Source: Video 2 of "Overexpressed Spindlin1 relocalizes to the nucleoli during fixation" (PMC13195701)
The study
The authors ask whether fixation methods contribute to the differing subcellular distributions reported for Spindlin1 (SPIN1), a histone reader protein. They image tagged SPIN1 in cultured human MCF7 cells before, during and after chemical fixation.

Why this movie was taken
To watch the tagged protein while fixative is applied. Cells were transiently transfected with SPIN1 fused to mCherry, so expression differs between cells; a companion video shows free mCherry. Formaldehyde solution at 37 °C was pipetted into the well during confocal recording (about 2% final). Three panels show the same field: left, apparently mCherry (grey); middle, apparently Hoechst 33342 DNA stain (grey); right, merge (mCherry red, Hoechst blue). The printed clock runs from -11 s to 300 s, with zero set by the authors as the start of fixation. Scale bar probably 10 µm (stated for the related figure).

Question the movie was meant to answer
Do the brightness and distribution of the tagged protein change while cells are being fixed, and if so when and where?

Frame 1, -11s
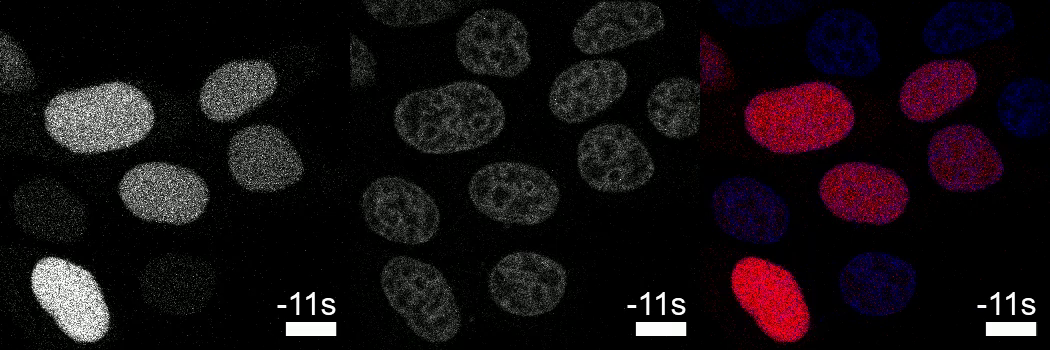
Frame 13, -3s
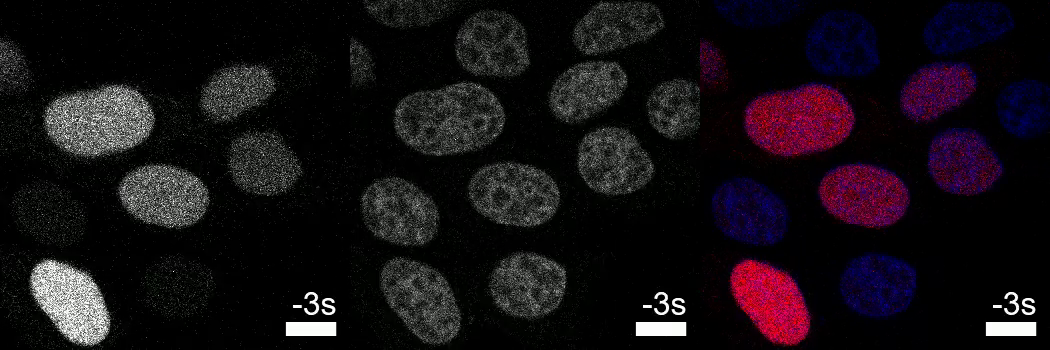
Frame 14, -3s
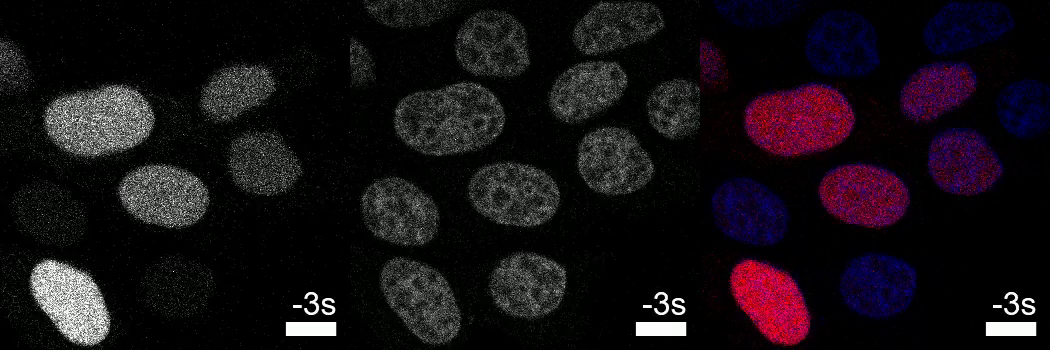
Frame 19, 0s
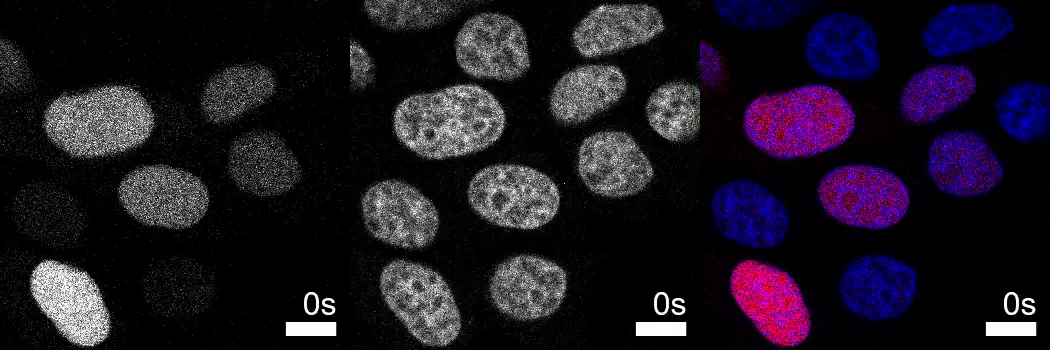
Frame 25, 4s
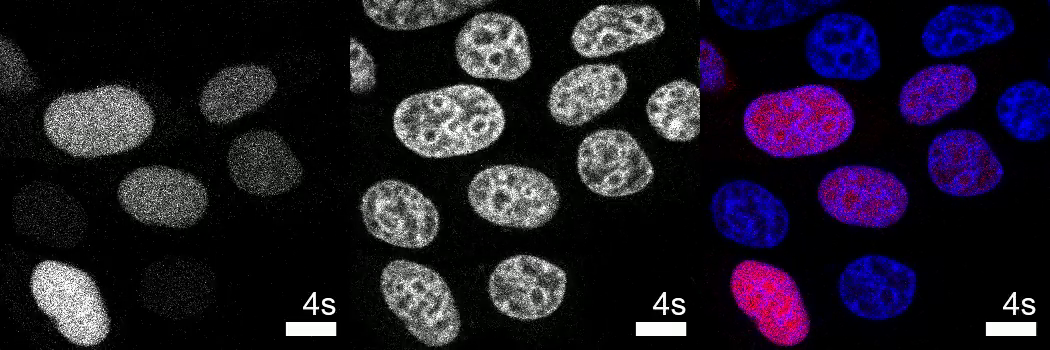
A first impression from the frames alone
The even live pattern may already hide a nucleolar affinity of SPIN1. The notes report that free mCherry is kept below the nucleoplasm in nucleoli, yet SPIN1-mCherry is about equal there before fixative. Inference: relative to an inert tag, SPIN1 already partitions into nucleoli in living cells, so fixation may amplify an existing preference instead of creating one. The companion's nucleolar exclusion also weakens during fixation, so part of the rise in SPIN1 ratio could be generic to the tag or to fixed nucleoli. Dividing the two ratios over time would isolate the SPIN1-specific part. This nuance changes the answer to whether nucleolar SPIN1 is an artefact.

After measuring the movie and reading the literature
Spindlin1's live nucleolar level already exceeds free tag
In one movie each, Spindlin1 filled the nucleoli of living cells about as much as the rest of the nucleus in 5 of 5 cells, while the free red tag was about half excluded in 5 of 5, and the free tag's exclusion also weakened once fixative was added.

The tests that would prove a live nucleolar affinity, a size-matched inert nuclear fusion, a live nucleolar marker and FRAP, cannot be run on these files. What follows is what two movies, one field each, can show.

An inert protein is usually sparse in nucleoli. Before fixative, free mCherry is at 0.55 of nucleoplasm (5 of 5 nuclei, 0.50-0.61). SPIN1-mCherry is at 1.03 (5 of 5 nuclei; 14 of 14 nucleoli at 0.94-1.06, six of them just below 1). So the even SPIN1 pattern hides a 1.9-fold difference from the tag, 1.7-fold with less favourable masks. Blur could flatten SPIN1, and live Hoechst holes are clear in only 5 of its 14 nucleoli, but those five still read 0.94-1.01.

During fixation SPIN1 reaches 1.56. Free mCherry also rises, to 0.74, in 5 of 5 nuclei with clear nucleoli. Two dimmer nuclei, excluded because the masks had no Hoechst hole, stayed flat or fell. The companion is defocused at 45-95 s. At the plateau, focus judged by Hoechst is no worse in 4 of 5 nuclei; the fifth, with the largest rise, is doubtful. Hoechst brightens at zero and loses fine contrast, so this focus check is imperfect.

Dividing the curves leaves SPIN1 a gain of 13-24%, depending on masks. The tag shares 48-71% of the rise on a log scale and 36% in plain differences. A flat corrected curve over the first 40 s appears with tracked masks but not with late masks. The share is thus real but unsettled in size, and dimming, loss and capture are not separated.

The paper plots both curves (Fig 1C), shows in Fig 1D that SPIN1 without its N-terminus is excluded from live nucleoli while N-terminal pieces are enriched, and names the N-terminus as driver. Its text calls free mCherry largely unchanged and ties enrichment to fixation. Its Fig 2B, with many cells, has a live median nearer 0.9 and some strongly excluded cells, so the gap may be smaller in general. Supplementary figures were not supplied.

The nearest opened outside paper, PMC11630302, already reports by live imaging an N-terminus-dependent nucleolar GFP-SPIN1; PMC9817179 gives the amplification principle; Zarebski 2021 could not be opened. What is left as new is the tag correction.

The observation stands. The interpretation is partly supported: a relative live preference is likely (about 80%), absolute live enrichment is not seen, and a generic part of the fixation effect is likely (about 75%) but not sized.

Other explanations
(a) Out-of-focus light gives SPIN1's live ratio near 1: about 10%. For: live Hoechst holes are shallow in this movie (about 0.85 against 0.54 in the companion) and below 0.9 in only 5 of 14 nucleoli. Against: those five still give 0.94-1.01, and all 14 show sharp contrast of 1.34-1.64 later in the same field.

(b) The tag's rise is defocus, motion or mask error: about 20%. For: true at 45-95 s; possible in one of five nuclei at the plateau; fine Hoechst contrast halves; two excluded nuclei do not rise. Against: 4 of 5 nuclei have a darker Hoechst nucleolus at the plateau than live, and tracking keeps the rise in 5 of 5.

(c) The live gap reflects the wrong control, because free mCherry is small and also cytosolic: about 10%. Ratios use nucleoplasm only, but no nuclear inert control exists in the movies.

(d) Fixation creates all of the nucleolar preference: about 10%. A ratio above 1 does appear only with fixative, but the relative gap precedes it.

(e) Video gamma or clipping: about 5% for the order of the live ratios, more for the sizes. A pure gamma leaves order and log share unchanged; an offset or clipping would not.

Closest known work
Nearest opened: PMC13195701 (source, read in full): same two curves plotted, not divided; N-terminus named as driver.

PMC11630302 (opened): GFP-SPIN1 nucleolar, and live imaging with IDR deletions loses it; cites Zhang 2018 for the 28-44 motif. Same: N-terminal nucleolar preference in living cells. Different: absolute enrichment, GFP, other cells, no fixation time course.

PMC9817179 (opened in part): fixation can amplify or reduce a live partition by unequal fixation rates. Same principle; different structures.

PMC6053083 (opened in part): free GFP changes concentration at the nucleolar border and diffuses more slowly inside, live.

PMC4535772 (opened in part): plant HMGB; interphase nucleolar signal unchanged by fixation.

PMC2645674 (abstract only): brief interactions are missed by formaldehyde.

PMC9543561, Zarebski 2021 (not opened; not in the collection): by its title, chromatin proteins moving to nucleoli after fixation; probably the closest general precedent, so novelty against it is unchecked.

Left as new: only the division of the SPIN1 curve by the tag curve and the resulting shares.

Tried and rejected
First automatic masks merged touching nuclei; replaced by watershed. Late-frame masks on live companion frames gave mCherry 0.61 rather than 0.55 because nuclei shift; I prefer live or tracked masks, but report the late-mask result (x1.24, share 48%, no flat early phase) because it weakens the tag's share. Two dim companion nuclei without live Hoechst holes were left out; they do not rise. One very dim SPIN1 nucleus was left out; it agrees with the others. The 45-95 s hump was rejected as defocus. Red signal in untransfected nuclei is too small to matter (at most +0.3 grey level). Tracking picks the darkest position, a small downward bias for mCherry in all frames. No published inert-tag nucleolar partition value was found to compare with.

